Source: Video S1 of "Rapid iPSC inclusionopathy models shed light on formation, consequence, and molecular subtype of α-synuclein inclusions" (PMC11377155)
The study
The authors turn human iPSCs into cortical neurons by inducing NGN2, while overexpressing aggregation-prone α-synuclein, and study the different kinds of inclusion that form. Some cultures are also seeded with preformed α-synuclein fibrils.

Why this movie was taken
It appears to be one of the live recordings of neurons exposed to a small molecule, trifluoperazine or nortriptyline; which one, the dose, the moment of addition and whether this culture was seeded are not certain. The neurons express A53T α-synuclein tagged with sfGFP (most likely the green channel) and were preloaded with the neutral lipid dye LipidSpot 610 (most likely red). Single panel, widefield fluorescence, 20 frames. The printed clock runs from 0 to 11 min 32.5 s, about 36 s per frame if evenly spaced. Scale bar 10 µm.

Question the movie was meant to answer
What happens to the α-synuclein and lipid dye signals in these neurons during the minutes of recording with the compound, and do different structures behave alike?

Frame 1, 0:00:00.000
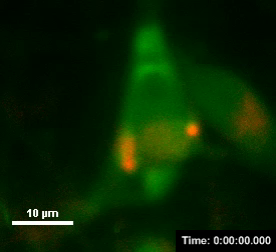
These are human cortical neurons, made from iPSCs with NGN2, that overproduce A53T α-synuclein-sfGFP. α-Synuclein is normally a soluble, presynaptically enriched protein that binds curved, acidic membranes through its N-terminal helix. A53T speeds its aggregation. In other work α-synuclein also sits on lipid droplet surfaces (PMC8635402), so inclusions may be lipid-rich or fibril-rich. Trifluoperazine and nortriptyline are cationic amphiphilic drugs that can enter membranes and acidic organelles, so the recording asks whether such a compound alters the protein, the lipid, or only certain structures.

At the start, the central neuron is intact, and α-synuclein fills its soma and tapering process as a mostly soluble pool. A dimmer rounded zone under a brighter cap is probably the nucleus beneath perinuclear cytoplasm. LipidSpot marks two compact bodies at opposite flanks of the soma: a round one about 2 µm across and an elongated one about 7 µm long with a brighter end, perhaps several droplets or inclusions lying together. Between them lies a broad, weakly stained region, possibly membranous organelles or an out-of-focus inclusion; the neighbouring neuron holds a similar one.

α-Synuclein is locally enriched at the compact bodies. It is nearly 30% brighter along the elongated body than in the cytoplasm beside it, and it forms a distinct spot on the round body. Protein therefore probably coats or mixes with the lipid, although widefield blur means overlap alone cannot prove binding. Whether drug is already present is unknown.

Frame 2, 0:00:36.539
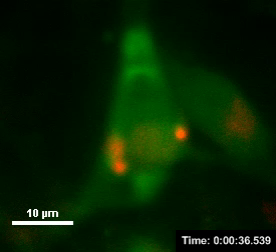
Both neurons lose some signal in both channels during this first half minute, while their organisation is unchanged. α-Synuclein-sfGFP dims by about 11% in the soma and in the neighbour alike, and the broad LipidSpot regions of both cells fade by about a fifth. Loss shared by two cells and both fluorophores fits bleaching, or a focus change as the field moves, better than selective dissolution. Both neurons shift about 2 µm together, so this is movement of the whole field rather than cell migration or transport. There is no leakage, new aggregate or loss of a lipid-rich body.

The elongated LipidSpot-positive body now looks like two parts, a compact round end about 2 µm across and a more diffuse segment beside it, their centres about 3 µm apart. This supports the earlier idea of several structures lying together. The round end resembles the body on the opposite flank, and both may be dense neutral-lipid stores, while the diffuse part carries relatively more α-synuclein-sfGFP signal for its dye and may be a mixed protein–membrane inclusion. The two parts could be separating slightly, but fading of the dye between them or a small focus change would also make the boundary clearer.

The round body keeps its distinct α-synuclein spot, so the protein there has not dispersed.

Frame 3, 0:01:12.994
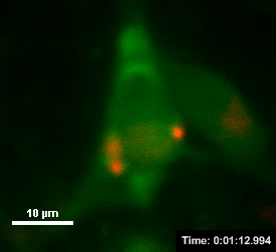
The neuron's lipid-dye sites keep fading together, while its soluble α-synuclein pool loses only a few percent. LipidSpot falls by about a tenth in both halves of the two-part body and by nearly a fifth in the broad regions of both neurons. The round body on the opposite flank looks unchanged, but its centre is at the top of the display range, which hides a small loss; averaged over the whole body it also dims. The structures have therefore not clearly diverged.

α-Synuclein-sfGFP still fills the soma and process and keeps its distinct spot on the round body. Its excess over the neighbouring cytoplasm along the two-part body is smaller than at the start. A cationic amphiphilic drug could displace both dye and protein from membranes, but bleaching or a slight focus or tilt change could explain so small a difference, so it is not yet a drug response.

The two parts lie just over 3 µm apart, at most a few tenths of a micrometre more than half a minute ago. The dye bridge between them fades faster than either part, so real separation and loss of bridging dye are both possible. The neurons again drift together, by about 0.5 µm.

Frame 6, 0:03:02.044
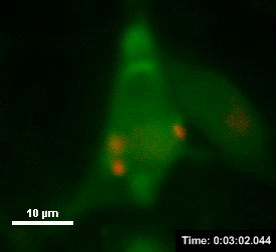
The neuron loses its distinct α-synuclein spot on the opposite round body, the clearest local protein change so far. The spot shrinks into the surrounding cytoplasmic signal by 1 min 49 s to 2 min 26 s, while the body's LipidSpot core is still bright, so bleed-through of the dye is unlikely to have made it. Protein may have left the droplet surface, but a focus change could also blur so small a spot. The soluble pool dims only about 6% over the same time, and the neighbour's similarly.

LipidSpot fades gradually in the two-part body, the broad region of the soma and the neighbour's similar region. Such shared fading fits bleaching or dye redistribution as well as a drug effect. The opposite round body stays compact and bright until about 2 min 26 s; by the next time point it is dimmer and obliquely elongated. Bleaching alone would not reshape it, so it probably tilted, moved during exposure, or resolved into adjoining droplets.

In the two-part body, the bridge between the parts fades and their centres lie nearly 4 µm apart, up from just over 3 µm, an increase that comes early and then holds. The diffuse part also shortens as the bridge fades, so loss of dye there could itself shift its apparent centre. α-Synuclein remains slightly enriched at both parts.

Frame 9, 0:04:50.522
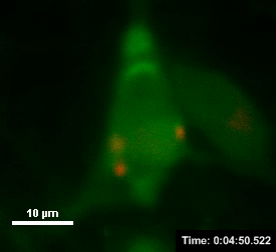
The neuron keeps losing LipidSpot signal gradually, most clearly where the dye is diffuse, while its compact lipid-rich bodies retain more of it. The broad region of the soma loses nearly half of its remaining signal and has almost merged with the surrounding cytoplasm. The neighbour's similar region fades more slowly, by about a third, and the diffuse half of the two-part body fades more than its round end. Dense neutral-lipid cores probably hold the dye longer than membranes or mixed inclusions. Drug-driven displacement from membranes would fit, but so would bleaching, since weak signals reach background first.

α-Synuclein-sfGFP stays almost constant in the diffuse half while the dye there falls by about a quarter, so that fading reflects dye or lipid loss without visible protein release. At the round end, by contrast, α-synuclein dims by about a tenth, more than the soma's few percent. The two parts remain about 4 µm apart, so they are no longer clearly separating.

The opposite body becomes rounder and brighter at 4 min 14 s, then narrower and upright. This reversibility favours a small body turning or jiggling, or passing through focus, over the lasting split into droplets that I suggested earlier.

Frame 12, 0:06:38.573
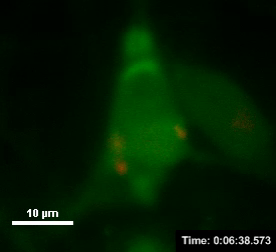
The neuron's lipid-rich bodies continue the slow loss of LipidSpot that has run since the start, and the compact and diffuse sites still differ in degree. The round end of the two-part body loses about a quarter of its remaining signal but stays distinct, its diffuse half loses about a third and becomes faint and grainy, and the broad region of the soma is barely above background, with the neighbour's region still a little clearer. This gradual, shared decline fits bleaching as well as drug-driven loss of dye or lipid.

α-Synuclein-sfGFP dims a further few percent across both neurons, with no new aggregation. Its slight excess at the two halves of the lipid body disappears, so the protein there can no longer be told from the soluble pool. Protein leaving these sites, or a small focus shift, would look the same. The halves stay about 4 µm apart.

The opposite body becomes oblique by 5 min 26 s and stays so, with a small end pointing into the soma and a larger outer end. The smaller end is brighter at first, then the larger one dominates. I leaned too far toward a single turning body: a cluster of at least two adjoining droplets that rotates or rearranges now fits better, though focus could change their relative brightness.

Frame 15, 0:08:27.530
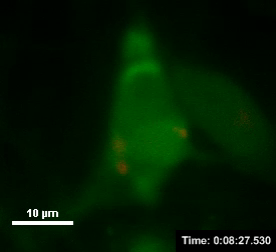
The neuron continues to lose LipidSpot signal overall, but its two flanks now flicker in opposite directions. The opposite body brightens at 7 min 14 s and 7 min 51 s while the diffuse half of the two-part body dips; at 8 min 27 s the opposite body falls sharply and the diffuse half partly recovers. Dye destroyed by bleaching or carried away by a drug would not return, so a slight tilt or focus change probably trades one flank against the other. Brightness changes over single time points therefore say little about chemistry here.

The broad region of the soma is now indistinguishable from the cytoplasm, the neighbour's is a few faint grains, and the compact bodies dim but survive. Small cores that outlast diffuse staining probably hold more dye-accessible lipid, so the same fractional loss leaves them visible longer.

The opposite body keeps its small inner and larger outer ends, and its axis swings gradually toward the soma's interior throughout. The inner end fades more, consistent with adjoining droplets of unequal size, or with one leaving focus.

α-Synuclein-sfGFP still fills the soma and process but dims by a few percent, rather more at the diffuse half. The perinuclear cap becomes crisper and more oblique, which also points to a changing focus or cell tilt. The halves remain about 4 µm apart.

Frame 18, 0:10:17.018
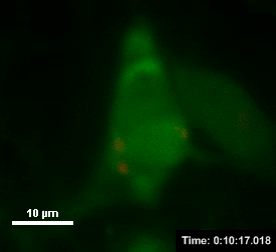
The neuron keeps losing LipidSpot signal unevenly, and the small paired body on the flank nearest the neighbouring neuron now loses it most. That body falls by about 40%, while the round end of the two-part body falls by about 15% and the diffuse half stays at the level it regained. The larger outer end of the pair, about as bright as the round end at 8 min 27 s, becomes dimmer than either half of the two-part body. Its two ends still lie about 1.5 µm apart, so the weak bridge between them at the latest time probably reflects low signal rather than a new split.

The diffuse half nearly matches its round partner, which weakens my earlier rule that compact cores keep dye longest. The opposite flanks again behave differently, so a tilt that favours the two-part body could contribute alongside real differences in dye retention.

The diffuse half shows no α-synuclein enrichment: its sfGFP signal is slightly below that of the adjoining cytoplasm. The movie therefore does not show protein remaining behind in an inclusion there as the dye leaves. Soluble α-synuclein still fills the soma, a few percent dimmer, and the halves stay about 4 µm apart.

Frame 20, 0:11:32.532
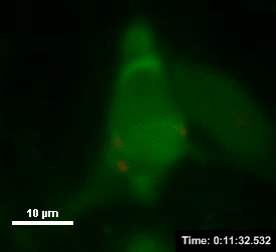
The neuron ends the recording with most of its soluble α-synuclein signal and only remnants of LipidSpot staining. The diffuse half of the two-part body dims over both of the last intervals, losing more than a third and breaking into scattered grains, while its round partner loses less than a tenth and is now the clearest dye-rich site. This partly restores the idea that compact cores hold dye longest. The paired body's inner end weakens by 10 min 54 s and then stays faint, and the halves remain about 4 µm apart.

No α-synuclein focus stands out from the cytoplasm at any lipid-rich site, although local enrichment was present at the start. α-Synuclein is down by about a third across the field since the start, by about a third in the neighbour and by nearly 40% at the lipid bodies and at the pole opposite the process, but only about 16% in the middle of the soma. A shared loss fits bleaching; the extra loss at the bodies could be protein leaving them or a focus shift.

Overall, the structures differ in how fast they lose visible dye, but dissolution of an inclusion is not shown. Drug-driven displacement of dye, lipid or bound protein remains plausible, yet without an untreated control bleaching cannot be excluded.

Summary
These human neurons maintain a large, mostly soluble pool of A53T α-synuclein-sfGFP alongside several LipidSpot-positive structures, which probably include neutral-lipid droplets and mixed protein–membrane material. At 0:00 the central neuron contains an elongated body on one flank, a round body on the other, and a broad, weakly stained region between them; its neighbour holds a similar region. α-Synuclein is enriched at the compact bodies at first, nearly 30% above the nearby cytoplasm along the elongated one. The elongated body resolves into a compact and a diffuse part, about 3 µm apart at 1:13 and nearly 4 µm from about 1:49 onward. LipidSpot declines from the first interval with no sudden phase. It reaches half its starting level at about 2 min in the broad regions, 3 min in the opposite body, 4 min in the diffuse part and 5 min in the compact part. The opposite body shows two ends from 5:27. α-Synuclein dims too, by about 11% in the first interval and about a third by 11:33, in both neurons. Its spot on the opposite body merges into the cytoplasm by about 2:26, and its excess at the two-part body is gone by about 6:38. No new aggregates form and both neurons remain intact.

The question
The movie answers this partly. LipidSpot falls strongly at every site, by about 80–90% in the compact bodies and almost completely in the diffuse regions, whereas about two thirds of the α-synuclein signal remains (compare 0:00, 4:51 and 11:33). The structures do not look identical, but a small subtracted background would make the weak regions appear to fade faster at the same true rate, so different chemistry is not proven. Some lipid-droplet dyes also exchange with a pool outside the droplet that replaces bleached dye (PMC11672300), which could prolong signal without any drug effect. The paper's companion recording, on almost the same clock, helps: its LipidSpot dots and clouds vanish by about 5 min, its α-synuclein falls along a very similar curve, and its compact α-synuclein inclusion persists. Similar loss of protein signal in two fields fits bleaching, although both may contain drug. The movie therefore cannot separate bleaching from drug-driven loss of dye or lipid without an untreated control and a known addition time. Local α-synuclein enrichment disappears here, but whether protein left the lipid or the bodies shifted in focus is unresolved.

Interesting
1. α-Synuclein loses its distinct spot on the opposite body while the dye core there is still bright. The compound could displace protein from a droplet surface, where α-synuclein is known to sit in other cells (PMC8635402). Confidence is low to moderate, because the display hides small dye losses and focus may have changed. Confocal stacks with vehicle controls and a droplet-coat marker such as tagged perilipin would test it.

2. The opposite body reveals two ends about 1.5 µm apart, and its axis swings between 5:27 and 8:28. It may be a droplet cluster that rotates, or one droplet beside another organelle. I am moderately confident of two parts, but not that they split; at 7:15–7:51 it brightens while the other flank dims, which suggests tilt or focus. Super-resolution imaging or correlative electron microscopy would distinguish these.

3. α-Synuclein dims by a third or more at both poles of the soma and at the lipid bodies, but only about 16% in the middle. Protein could redistribute or the cell could change shape. Confidence is low, because focus drift could do this. The apparent 1 µm parting of the two-part body is similarly uncertain, since the dye bridge fades and the diffuse part shortens as it happens. A volume-filling fluorescent protein imaged in three dimensions, with vehicle controls, would separate these.

